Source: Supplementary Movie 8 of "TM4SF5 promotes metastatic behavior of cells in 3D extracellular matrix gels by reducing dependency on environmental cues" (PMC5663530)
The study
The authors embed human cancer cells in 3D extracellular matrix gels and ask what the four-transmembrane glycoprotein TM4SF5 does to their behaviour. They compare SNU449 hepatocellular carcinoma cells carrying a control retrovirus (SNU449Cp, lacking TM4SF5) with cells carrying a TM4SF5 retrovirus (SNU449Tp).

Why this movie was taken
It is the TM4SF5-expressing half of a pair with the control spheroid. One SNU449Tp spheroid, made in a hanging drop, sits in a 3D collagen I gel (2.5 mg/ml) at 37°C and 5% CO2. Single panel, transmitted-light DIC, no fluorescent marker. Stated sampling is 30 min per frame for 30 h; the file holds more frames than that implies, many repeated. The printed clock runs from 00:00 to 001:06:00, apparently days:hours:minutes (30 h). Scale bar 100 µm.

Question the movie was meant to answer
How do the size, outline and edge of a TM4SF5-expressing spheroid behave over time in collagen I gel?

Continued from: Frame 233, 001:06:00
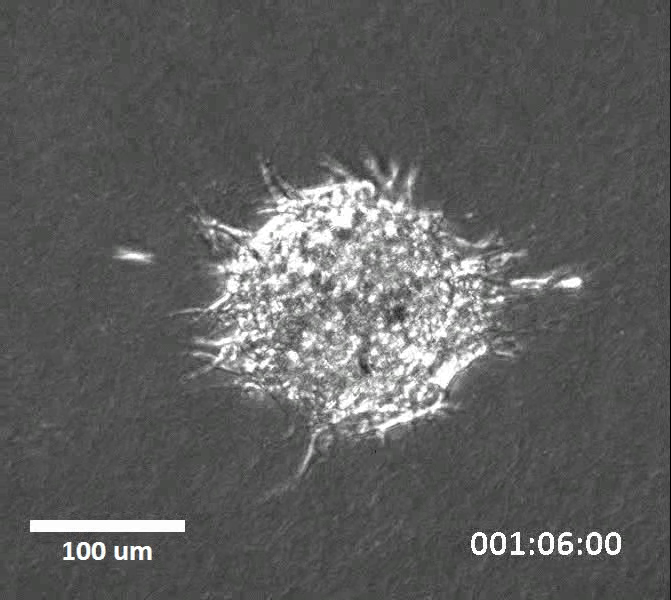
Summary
The spheroid works as a balance between cohesion, which holds SNU449Tp cells together, and the pull of rim cells on collagen, probably through integrins and actomyosin. In the first 2.5 h the angular aggregate rounds up and fills out. From about 03:00 single rim cells send thin protrusions into the gel, but most retract. By 10:00-15:00 several last for hours, and the rim between corners flattens, probably under tension between attachments. A cone of processes builds on one flank by 17:59, and probing then spreads around much of the rim by 20:29-22:59. The surrounding gel is drawn toward the spheroid on all sides: about 5 µm between 00:59 and 20:29, and about 2 µm more by the end. The cone's leading process collapses near 23:30, then regrows from about 001:00:59. Late in the movie, one spindle-like element separates on the opposite flank and ends nearly 50 µm from the rim. The body stays whole and widens from about 140 to 180 µm, most of it before 23:30, through spreading, proliferation or both.

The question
A TM4SF5-expressing spheroid enlarges substantially (about 75% in projected area), keeps a cohesive core and changes from a nearly smooth edge to one bearing around 15 distinct processes. The edge is almost bare at 00:00, has few protrusions at 09:59, a cone at 17:59, and processes around most of the rim at 001:06:00. Outgrowth is mainly thin extensions, with at most one separated cell or fragment. The companion control spheroid gains about 35% in area, bears about five processes at the end, all late, and draws its gel in by only about 1 µm. The difference fits a pro-invasive role for TM4SF5; in colon cancer cells it also promotes dissemination from spheroids in collagen, with higher FAK phosphorylation [PMC5355095]. With one spheroid of each kind, and the control smaller and more irregular at the start, the movies suggest that role but do not prove it. One focal plane also leaves volume and links to the rim uncertain.

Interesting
1. The body expands while the gel moves inward. Other spheroids pull collagen in before cells leave, even while swelling, through surface tension and cell-matrix adhesion as well as active pulling [PMC11069407]. The inward movement is well supported, its cause is not. Beads in the gel, with a myosin inhibitor, would test it and show when pulling starts.

2. The lower-rim process lines up with a streak faintly present at 00:00 that shifts with the gel, so a cell may be following a collagen bundle. Confidence is moderate; reflection imaging of collagen with labelled membranes would test it.

3. The cone's leading process collapses, a ring-like body appears there, and a new process grows from the same place. A retained adhesion or softened track could favour regrowth, but this is speculative. Imaging F-actin, paxillin and collagen together would help.

4. The separated spindle is very slender, a neighbouring process beads and vanishes, and the cone's tip swells apart from its shaft. Cells may be escaping, or processes may be shedding anucleate fragments. The spindle's outward movement is fairly certain, its identity is not. Nuclear and membrane labels in confocal stacks would decide.

